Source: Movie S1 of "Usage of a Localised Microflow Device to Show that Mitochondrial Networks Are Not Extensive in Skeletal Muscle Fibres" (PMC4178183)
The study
The authors use a microflow pipette, which delivers a solution to a small patch of a cell and sucks it away again through side channels, on single fibres isolated from the flexor digitorum brevis (FDB) muscle of adult C57BL/6 mice, to test whether mitochondria are connected to each other.

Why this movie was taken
The uncoupler FCCP (100 µM), used to depolarise mitochondria, is applied to one end of a fibre for 120 s. The fibre is loaded with TMRE, a dye that reports mitochondrial membrane potential. Confocal intensity is shown in false colour: black/blue low, through green, yellow and red, to white high (bar at left). Main area: enlarged fibre end; red box, lower right: whole fibre. The clock is min:s, with 00:00 the start of FCCP; frames are about 7 s apart, from -00:35 to 04:26. The bright white halo at -00:21 and -00:14 is sulforhodamine B in Tyrode solution, marking the area exposed to the flow. White scale bar 50 µm.

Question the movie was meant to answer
Does the TMRE signal change during and after local FCCP delivery, and if so where along the fibre and when?

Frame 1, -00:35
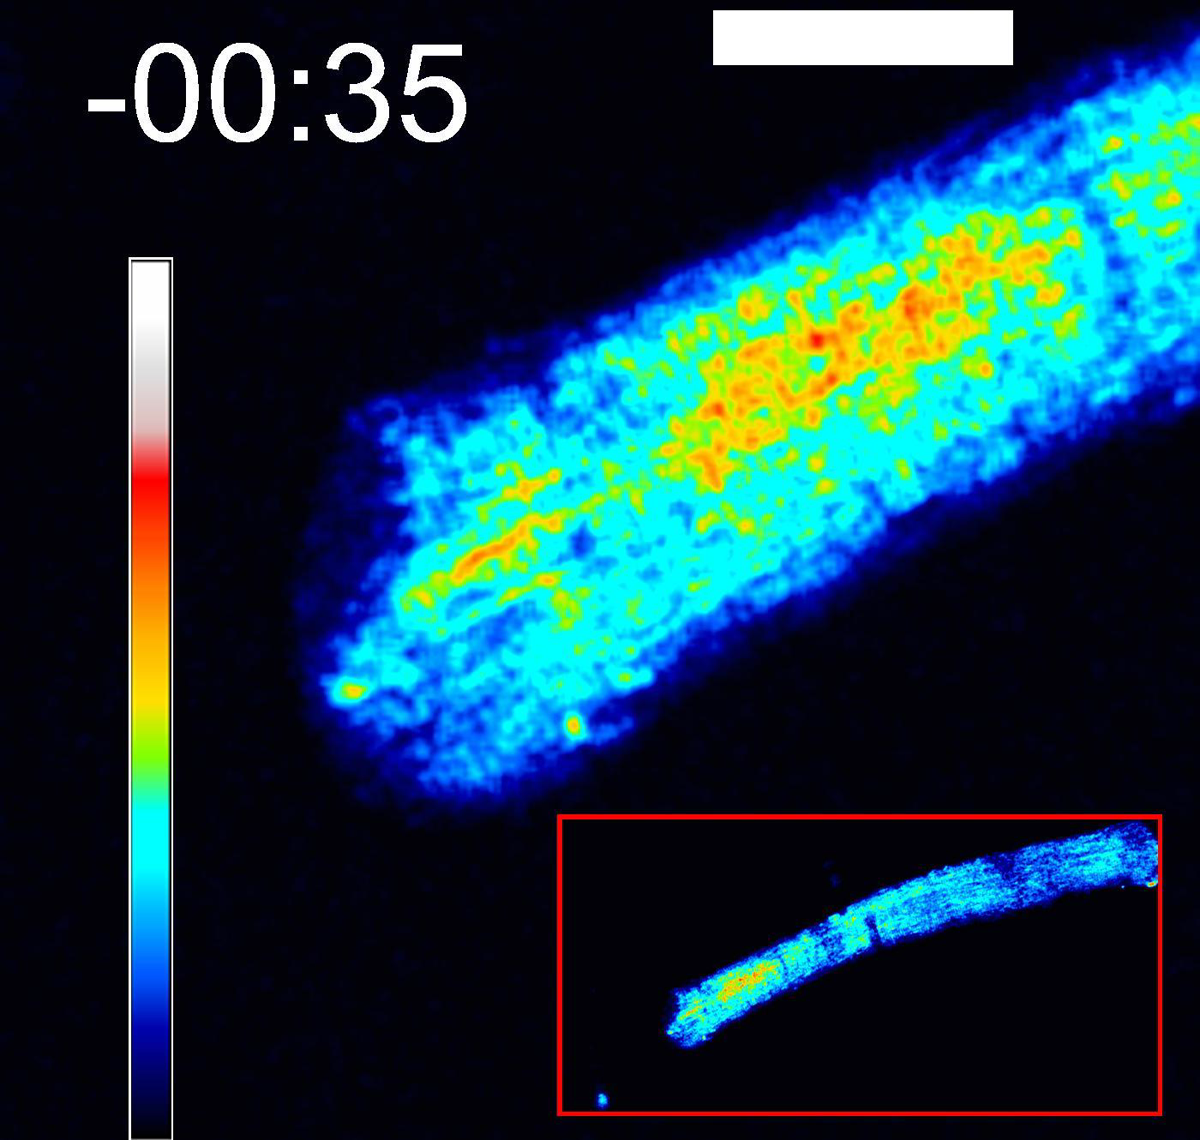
This is a single, living FDB muscle fibre, one long multinucleate cell whose mitochondria are packed between the myofibrils and beneath the sarcolemma. Their respiratory chain pumps protons out across the inner membrane, and the resulting potential, negative inside, drives ATP synthesis. TMRE, a permeant cation, accumulates in the matrix according to that potential. FCCP carries protons back across the membrane and collapses it, so TMRE should leave, unless the dye is concentrated enough to self-quench, in which case release could briefly brighten the signal.

Delivering FCCP to one end tests coupling. If mitochondria formed an electrically continuous network, depolarisation should spread quickly far beyond the exposed patch; if they are separate units, loss should stay local, apart from any spread of FCCP itself.

Before any drug, the mitochondria are energised along the whole fibre: TMRE is retained from the target end to the far end in the inset. Its fine, patchy texture and short lengthwise rows fit mitochondria lying among the myofibrils. Signal is strongest in the core a little behind the tip and weaker at the margins. That unevenness probably reflects mitochondrial density, fibre thickness or focus as much as potential, so each region is best compared with its own baseline.

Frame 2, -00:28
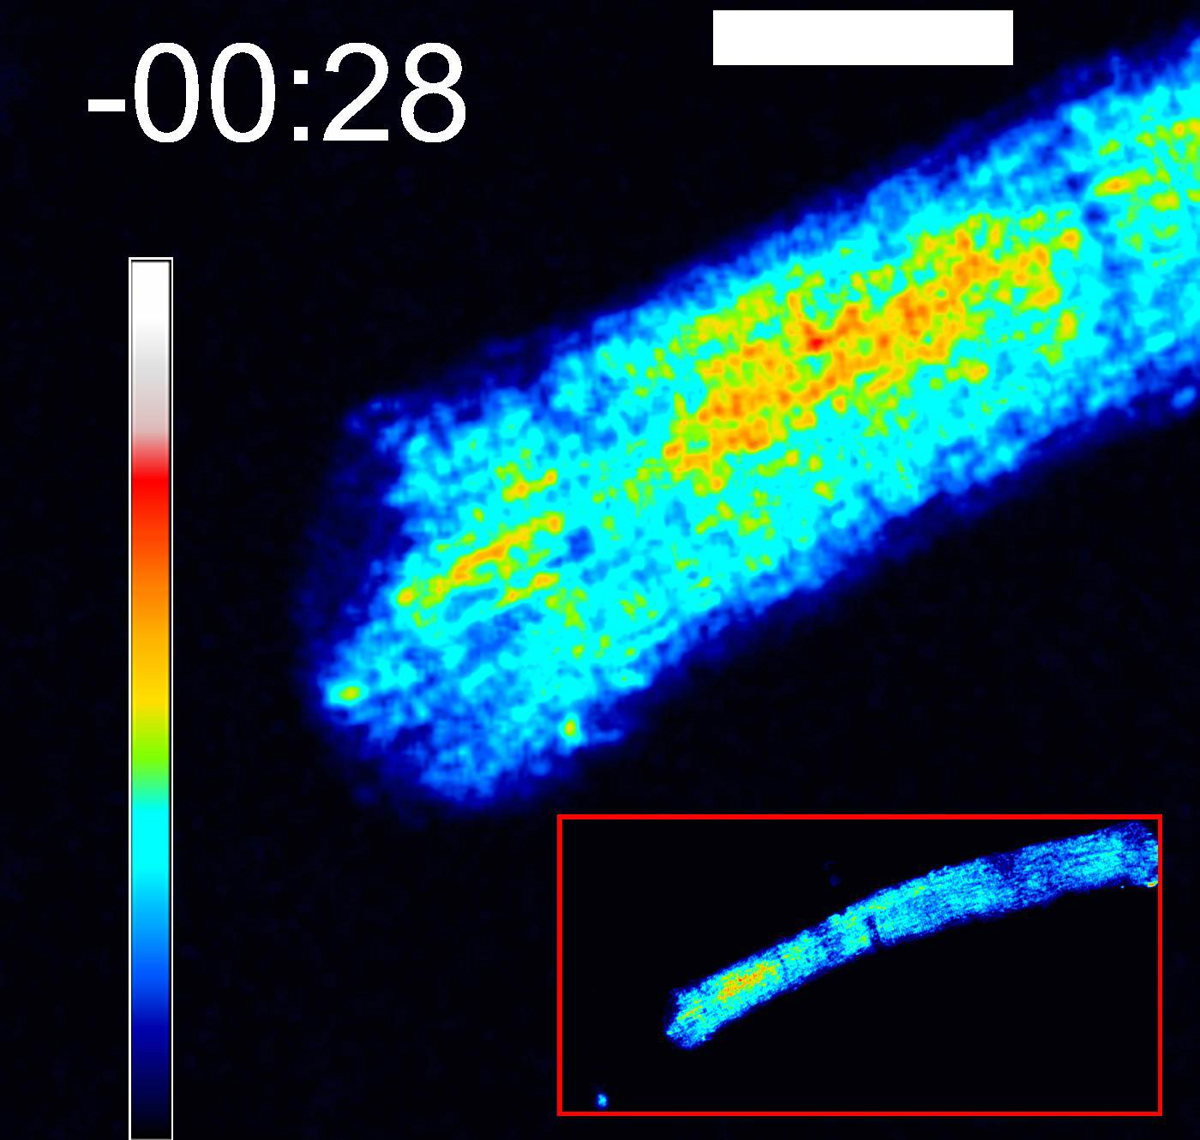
The mitochondria hold a steady potential over these 7 s, with proton pumping presumably balancing leak and ATP synthesis, so TMRE stays in the matrix. The energised core behind the tip, the lengthwise rows near the end and the weaker margins all persist, and the rest of the fibre in the inset is likewise unchanged. The fibre has not shortened or shifted appreciably.

Small patches within the core brighten or dim slightly, with no common direction. This is probably detector noise or slight focus change, though brief potential fluctuations in single mitochondria cannot be excluded at this resolution. That scatter sets the threshold: an FCCP effect should be a sustained change across neighbouring mitochondria. There is no sign so far of dye bleaching or light-induced depolarisation, although two frames are too few to rule out a slow drift.

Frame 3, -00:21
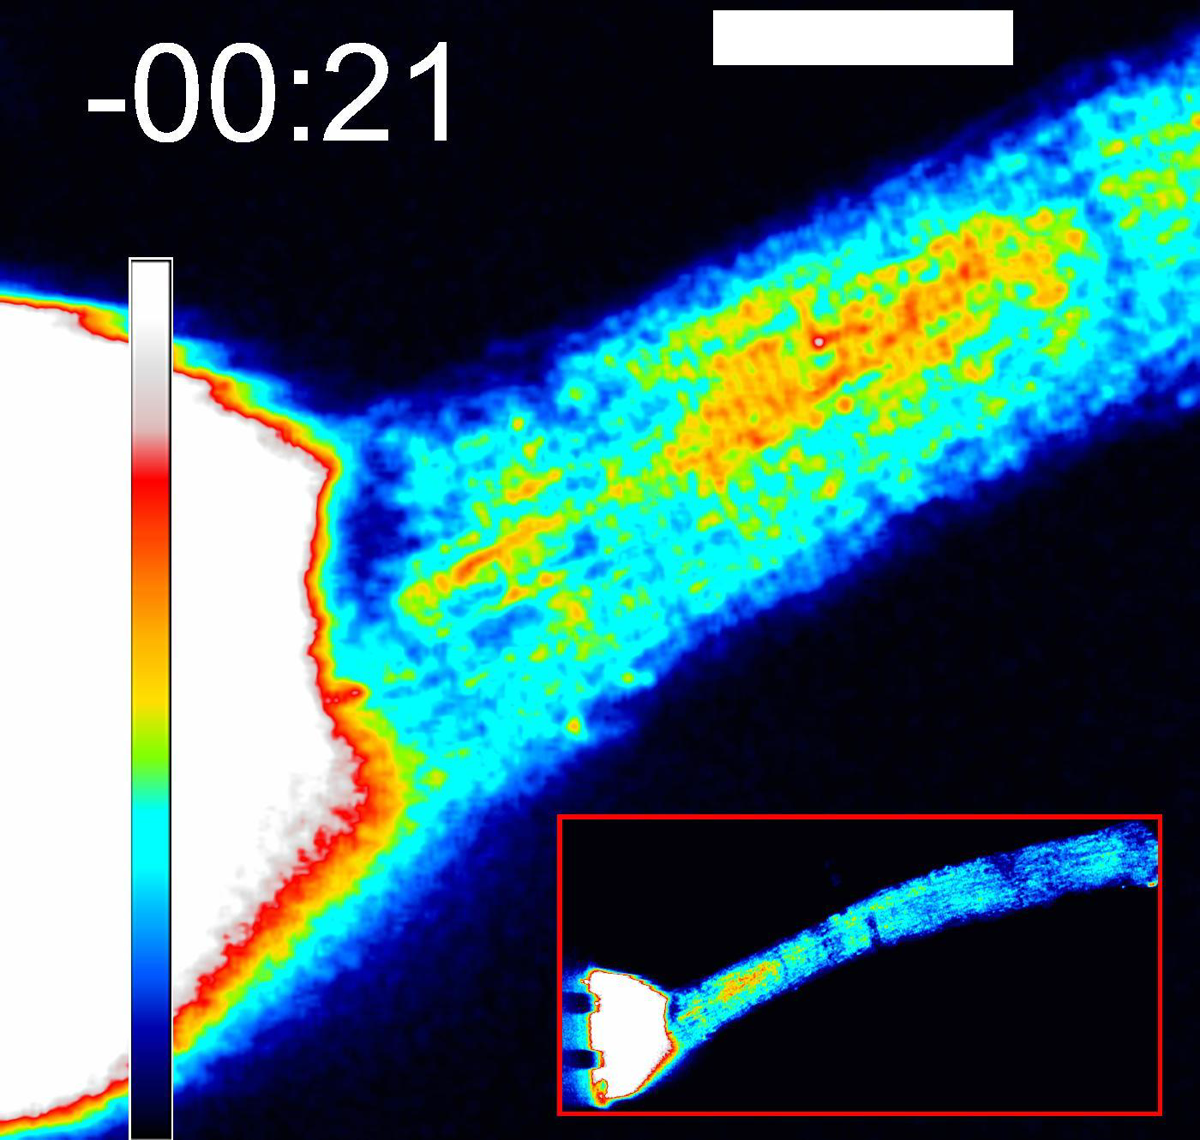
The fibre's mitochondria stay polarised while the pipette stream, carrying only Tyrode and sulforhodamine B, washes against its end. No FCCP is present yet, so this is a control for the flow itself: the jet causes no TMRE loss in the fibre that can be read beyond the marker, and no visible contraction. The lengthwise rows behind the tip and the energised core keep their places. Core and far fibre both read about 5% higher in this frame, so the rise is shared by the whole field and is no sign of local hyperpolarisation.

Sulforhodamine B is charged and poorly membrane-permeant, so it outlines the bath around the cell. Its strong signal overlaps roughly the last 10 µm of the tip, with a weaker haze, probably partly out-of-focus marker above and below the fibre, to about 20 µm; the higher signal there is marker fluorescence, not hyperpolarisation. The sharp margin suggests the side channels recapture most of the solution. FCCP is lipophilic and could spread further through membranes or cytosol, so this edge is only an approximate boundary for the drug.

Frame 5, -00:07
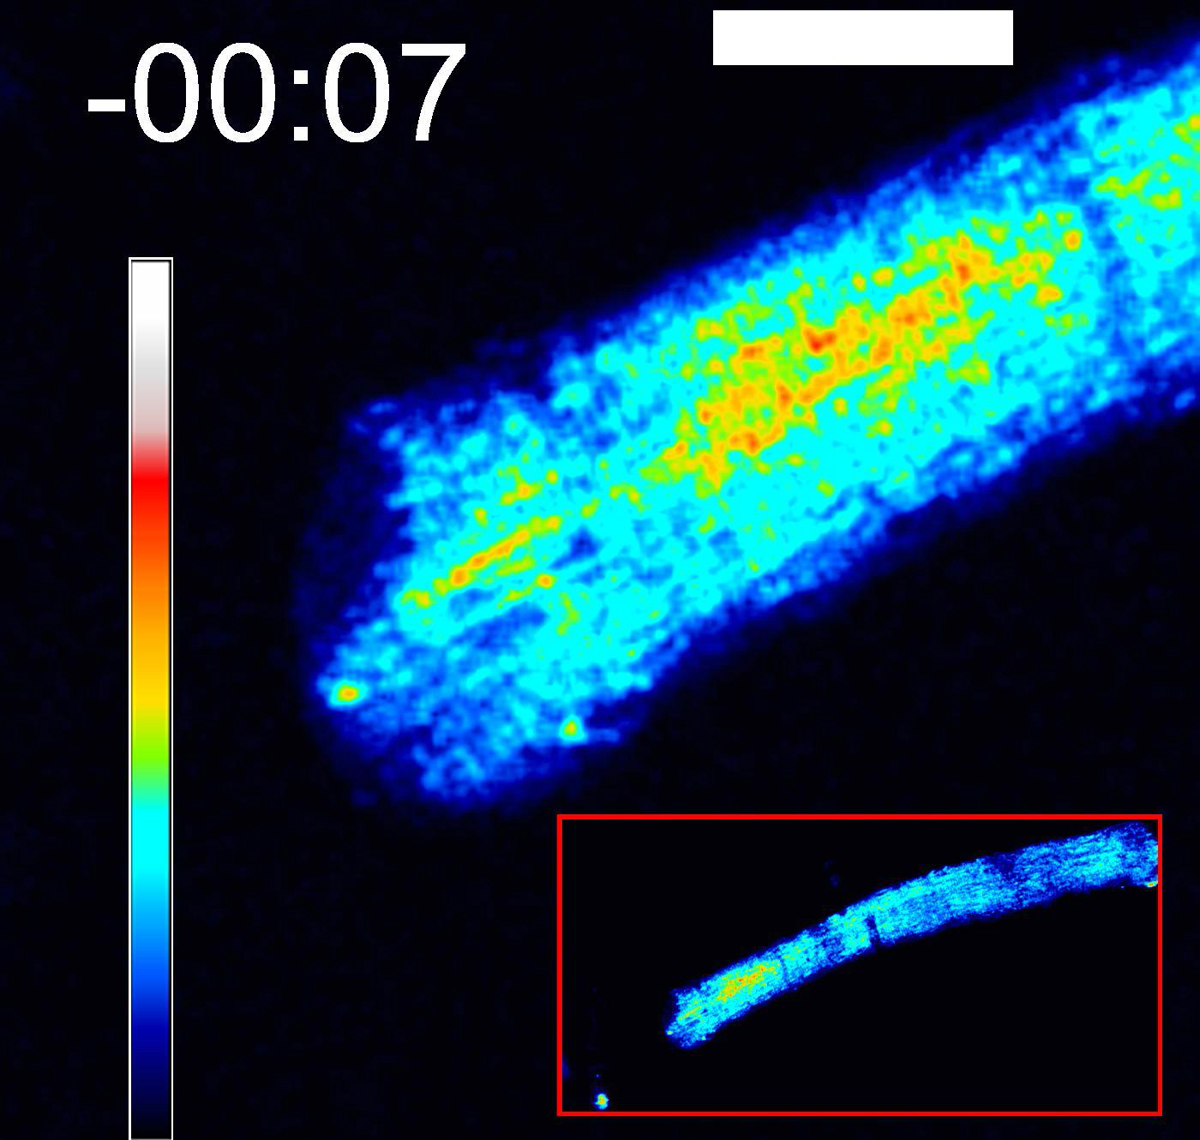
The fibre end has come through the trial flow with its mitochondria still energised. Once the marker solution is gone, the tip again holds TMRE, with the lengthwise rows in place and no patch of loss where the stream touched it. Mechanical contact and local exchange of Tyrode therefore did not measurably depolarise these mitochondria. The core's higher reading at -00:21 had already fallen by -00:14 and only partly recovered, which supports scatter rather than hyperpolarisation.

Sulforhodamine B leaves no obvious glow within the tip, so the sarcolemma there probably stayed intact and excluded it. Its clearance within about 7 s shows that the bath around the fibre exchanges quickly, although lipophilic FCCP may linger in membranes. The small bright spot at the tip matches the bump seen at the marker's edge, so the end has not noticeably moved. The outermost rim is dim before any FCCP, probably because mitochondria are sparse or out of focus there, and should not later be counted as drug-induced loss.

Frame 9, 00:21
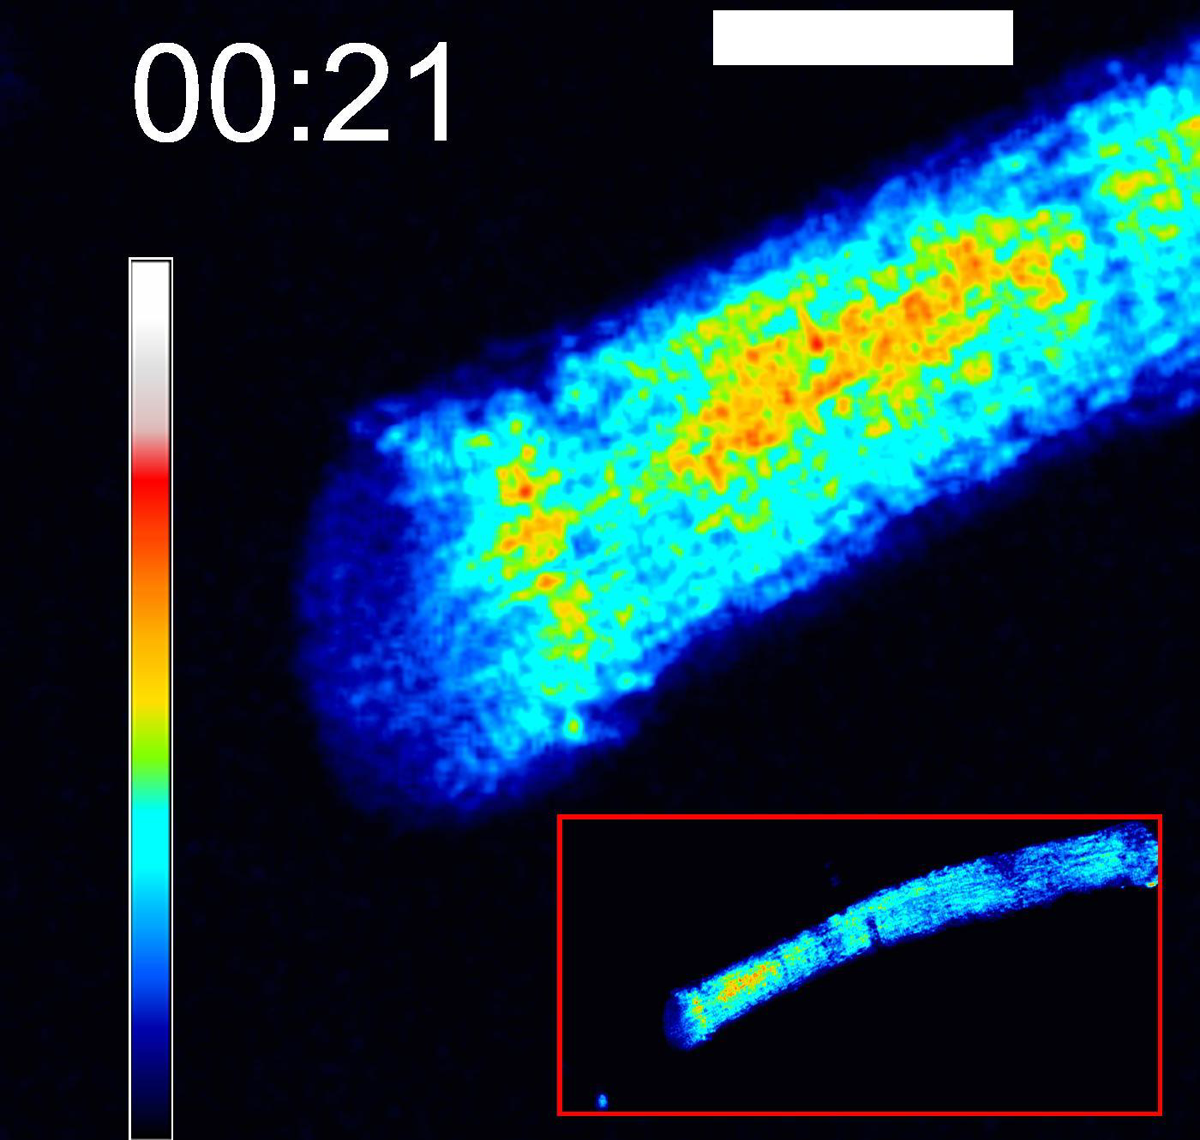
Mitochondria at the treated end are now losing their potential, while those farther back still hold theirs. At 00:00 the end is unchanged; by 00:07 the bright spot at the tip has gone, and by 00:21 TMRE is low and its mitochondrial texture blurred over roughly the last 20 µm. The faint, smooth remainder is probably dye released into the cytosol, as FCCP does in cultured neurons (PMC3587568). In support, the mitochondria-poor rim on one side of the tip rises well above its pre-drug level.

The inner limit of the loss creeps from about 13 to 33 µm between 00:07 and 00:21, some 1.4 µm/s, beyond the approximate marker boundary. That suits FCCP diffusing through the fibre; electrical spread through a continuous matrix should take well under one frame.

Just ahead of the loss, TMRE rises about 10% in a band running across the fibre, which shifts inward from about 38 to 46 µm between 00:14 and 00:21. Still-polarised mitochondria may be taking up the freed dye, or dye may be dequenching as depolarisation begins; this signal cannot separate the two. The core shows no gain of its own: its small rise by 00:00 was shared by the far fibre. That fibre stays energised, and the end has not contracted.

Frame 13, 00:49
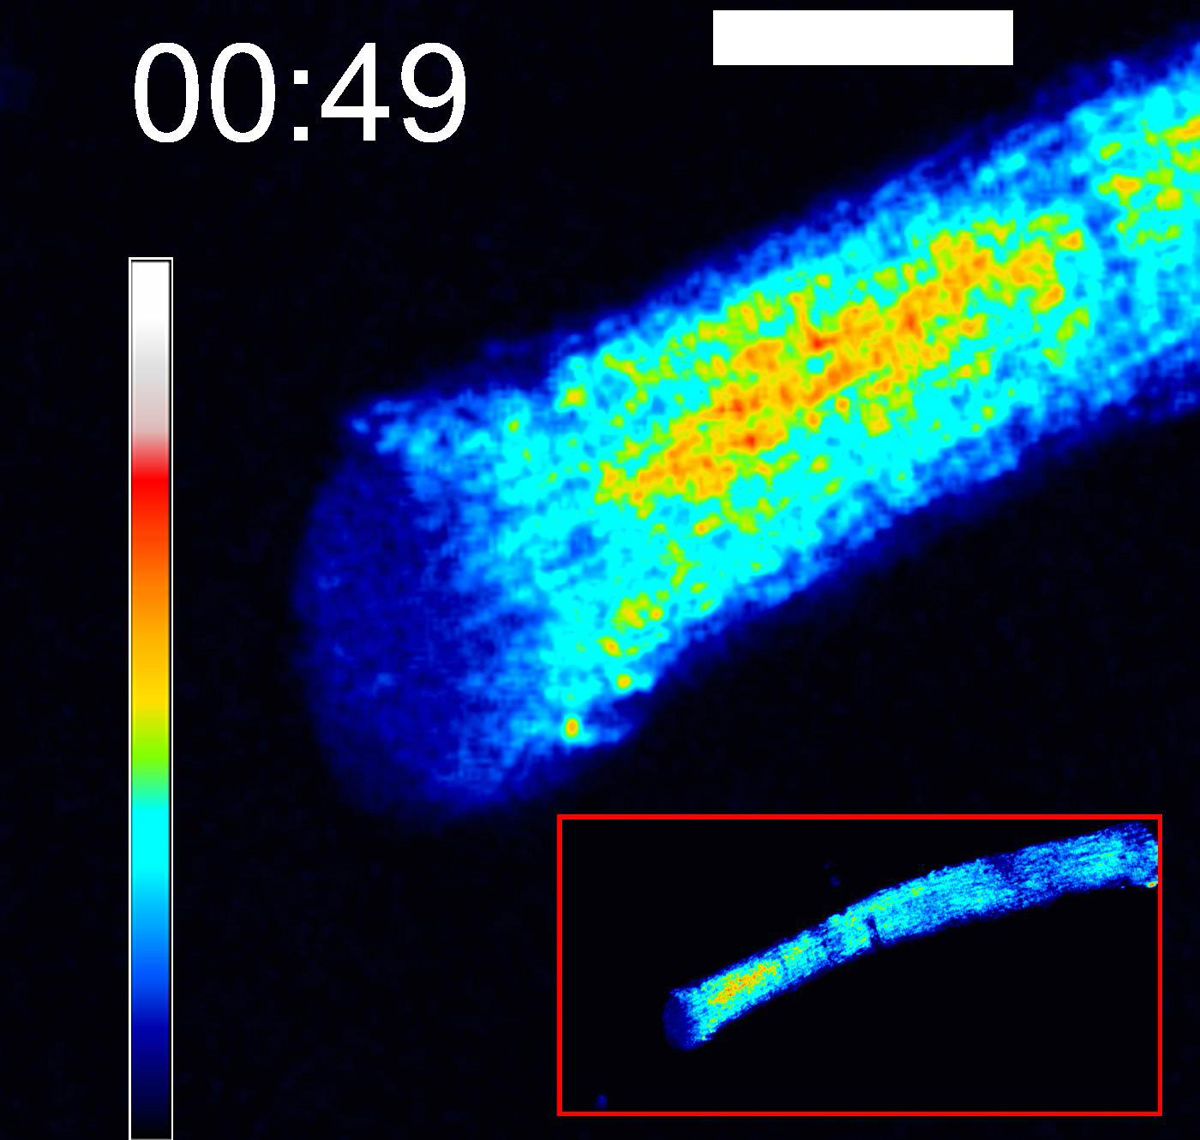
Depolarisation is deepening at the treated end but spreading more slowly, and mitochondria beyond about 50 µm still hold their potential. Nearly half the TMRE is gone out to about 25 µm, and weaker loss reaches about 47 µm, some 14 µm further than at 00:21: about 0.5 µm/s, a third of the initial rate. Slowing is expected if FCCP diffuses inward while membranes bind it and the surrounding bath removes it. The border is graded, as a declining FCCP concentration would produce, although short-range coupling between neighbours could also blur it.

The raised-TMRE band keeps travelling inward ahead of the loss. It has become broader and patchier, but still stands 10-15% above its own baseline, centred near 54 µm at 00:28-00:42 and about 65 µm now, where it merges with the core's tip-facing edge. Mitochondria it has passed then lose dye. Polarised mitochondria may be taking up dye released nearby, and the rim haze, which peaked near 00:28 at about twice its pre-drug level, is now declining; dequenching in an advancing zone of mild depolarisation remains possible.

The core and far fibre show no sustained loss, arguing against fibre-wide electrical continuity. The end has not visibly contracted.

